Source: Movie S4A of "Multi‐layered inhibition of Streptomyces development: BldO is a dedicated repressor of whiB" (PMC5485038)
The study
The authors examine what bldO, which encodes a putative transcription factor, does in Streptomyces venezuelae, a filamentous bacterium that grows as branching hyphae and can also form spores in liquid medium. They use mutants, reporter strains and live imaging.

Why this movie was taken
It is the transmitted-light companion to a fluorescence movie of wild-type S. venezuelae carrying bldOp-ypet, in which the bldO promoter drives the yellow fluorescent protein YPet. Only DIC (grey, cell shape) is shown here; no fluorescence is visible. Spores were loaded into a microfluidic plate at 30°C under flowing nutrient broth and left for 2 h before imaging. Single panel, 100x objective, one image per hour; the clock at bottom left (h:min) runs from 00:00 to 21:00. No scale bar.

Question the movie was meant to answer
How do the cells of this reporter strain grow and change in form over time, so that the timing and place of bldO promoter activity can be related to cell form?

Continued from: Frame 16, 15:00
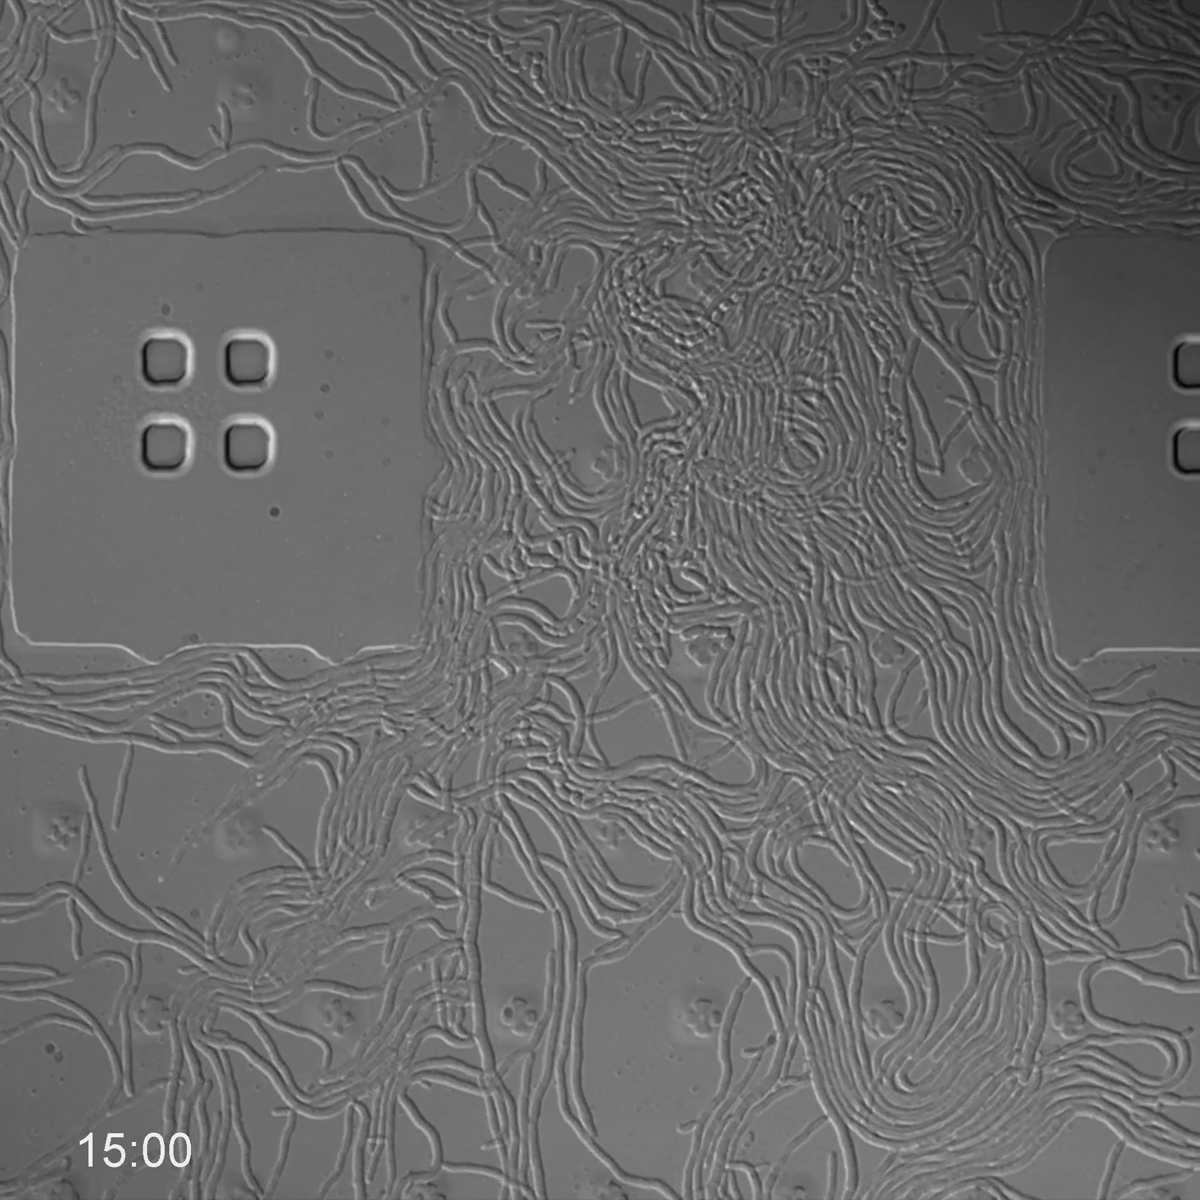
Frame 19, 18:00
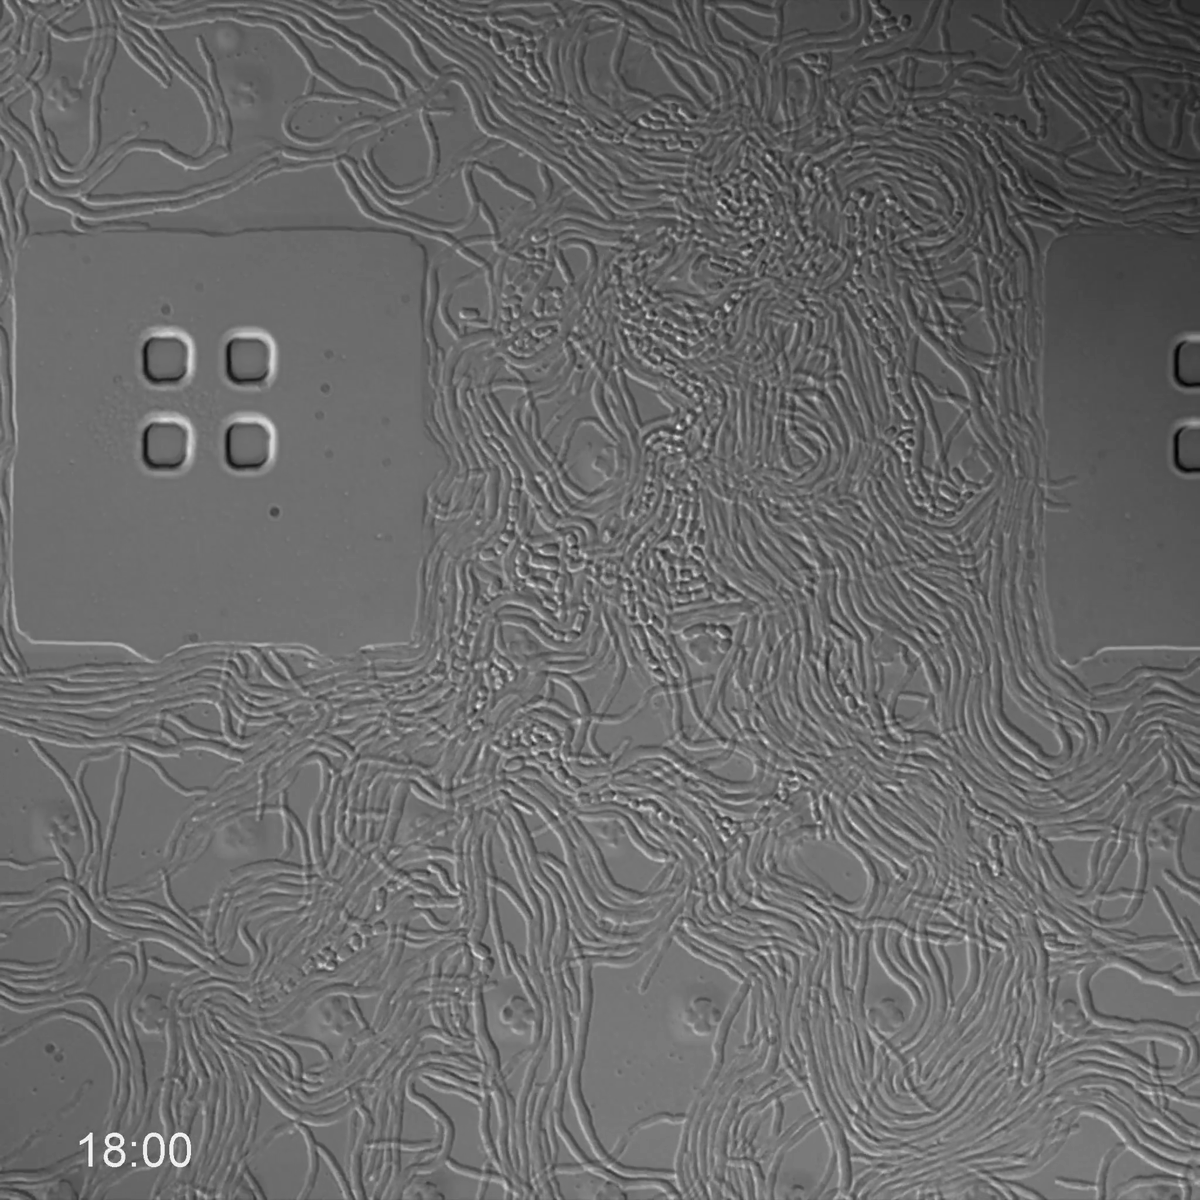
Sporulation is spreading in patches, hypha by hypha, while the rest of the colony keeps growing vegetatively. Along one strand below the core, hyphae that were faintly segmented at 15:00 are more clearly divided by 16:00 and form chains of rounded beads by 17:00 to 18:00. This progression, with similar-sized beads staying in rows, strengthens the case for sporulation over random fragmentation. FtsZ-directed septa have probably closed, and the new compartments are rounding up as prespores and maturing spores. Near the left-hand chamber block, a loop of hyphae still mostly intact at 15:00 falls apart into loose, short rounded cells by 17:00 to 18:00, showing that the compartments can separate; some larger oval pieces there remain ambiguous.

Smooth hyphae lie directly beside beaded ones, so shared crowding or nutrient depletion cannot alone set the timing; hyphal age or internal regulatory state probably matters too. At the edges, hyphae remain smooth, a tip extends into an open gap, and the lower sheets keep filling in. By 17:00 two short tips also emerge past the edge of the right-hand chamber block, where there were none an hour before.

Promoter activity should therefore be compared between adjacent smooth and beaded hyphae.

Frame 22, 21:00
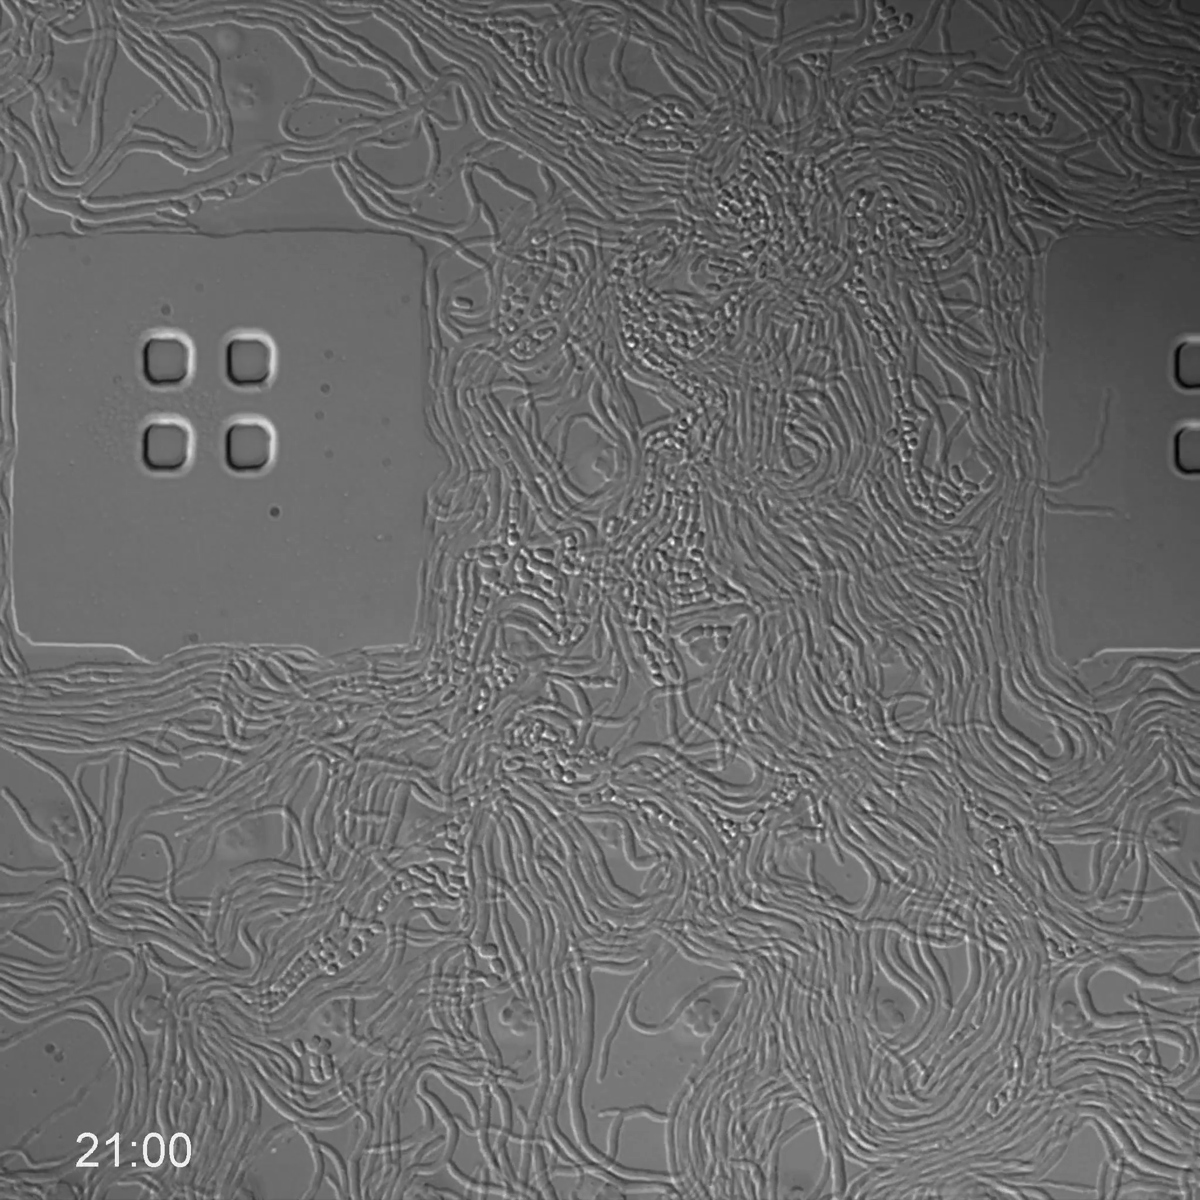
The mycelium ends the movie as a mosaic, with more hyphae sporulating while others still grow. Along the lower-left strand, scattered beads extend into longer rows up to the next bundle. Farther down, filaments only coarsely segmented at 18:00 divide into short compartments by 19:00, separate into loose ovals by 20:00 and lie as small, partly paired cells by 21:00. This patch lies apart from the older chains, so each hypha probably commits when its own regulators permit FtsZ-directed septation. The older chains mostly stay in place, with no clear germination. A few swollen bodies are larger than typical spores and may be abnormal compartments.

Vegetative growth persists but at a much lower pace: a tip in the open gap advances each hour only about a fifth as far as the leading tip did around 06:00, and least in the final hour. At the right-hand chamber block, the two stubs lengthen into slender hyphae beyond its edge, also slowly, so that barrier does not deflect every tip.

Most peripheral hyphae remain smooth, so bldO promoter activity must be read hypha by hypha, from germ tube to spore chain; DIC alone cannot show when it is on.

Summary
*Streptomyces venezuelae* builds a branching mycelium by tip growth, then divides some of its hyphae into spores. At 00:00 probably four cells lie in the chamber: two lone ovals and a rod with a round cell attached. One oval has a germ tube by 02:00 to 03:00, the rod follows, the round cell buds at 05:00 to 06:00, and the distant oval germinates only at about 09:00 to 11:00. By 06:00 the leader and the rod are small mycelia. Tips advance while older branch points stay in place, and new branches arise well behind them, as expected if DivIVA seeds wall growth at new sites. Multiplying tips fill much of the chamber by 12:00, packing hyphae into sheets that bend older filaments.

From about 14:00, some hyphae in the older core become beaded. Segments round into chains by 17:00 to 18:00, some cells come loose, and separate patches join in by 21:00. FtsZ-directed septa, regulated by Bld and Whi proteins in other work, probably divide these hyphae into spores; DIC shows only the resulting form. Other hyphae stay smooth, and some still extend slowly at the end.

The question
The strain passes from spore to germ tube (00:00 to 03:00 for the leader), branching mycelium (06:00 to about 13:00), then a mixture of vegetative and sporulating hyphae (about 14:00 to 21:00). The movie answers the cell-form part clearly at the level of the colony. For individual hyphae the answer is partial, because the core is too crowded to trace and hourly images miss the moment of septation. DIC alone cannot show when or where the *bldO* promoter is active. The companion fluorescence movie shows this same field: YPet is bright in the starting spores and fades as they grow out, probably inherited protein being diluted. It stays faint in hyphae until about 09:00, then rises at 10:00 to 12:00 in a subset of core hyphae, hours before beads appear. Loops bright at 11:00 to 12:00 are among those beaded from 14:00. The promoterless control stays far dimmer. Clock time alone is a poor guide, so YPet must be compared hypha by hypha.

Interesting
1. Smooth hyphae lie directly beside beaded ones (18:00, 21:00). Age, lineage or regulatory state may set commitment alongside local conditions. In other work BldO represses *whiB*, whose early expression is enough to trigger precocious sporulation (PMC6428758), so differing WhiB levels are one candidate. I am fairly sure of the pattern, but not of the cause. Tracing lineages in a sparse chamber with FtsZ and *whi* reporters, then changing the medium, would separate these.

2. Two slender hyphae enter the right-hand chamber block from 17:00 and lengthen to 21:00, although most hyphae run along its edge. Turgor and tip wall synthesis may let them squeeze into a narrow gap; an existing leak is equally possible. I am confident they enter, but unsure that they force their way: their slow advance fits a tight gap, but a tip in the open is also slow by then. Testing gaps of known height at different osmolarities would help.

3. The distant spore germinates about seven hours after the leader, in the same broth. It swells slightly by 04:00, pauses, then lengthens at 09:00 and has a long tube by 11:00. Deeper dormancy, damage needing repair or a local cue from arriving hyphae could explain the delay; I am confident of the delay, not the cause, and four cells are too few to judge. Tracking hundreds of isolated and crowded spores, with and without added germinants, would distinguish these.

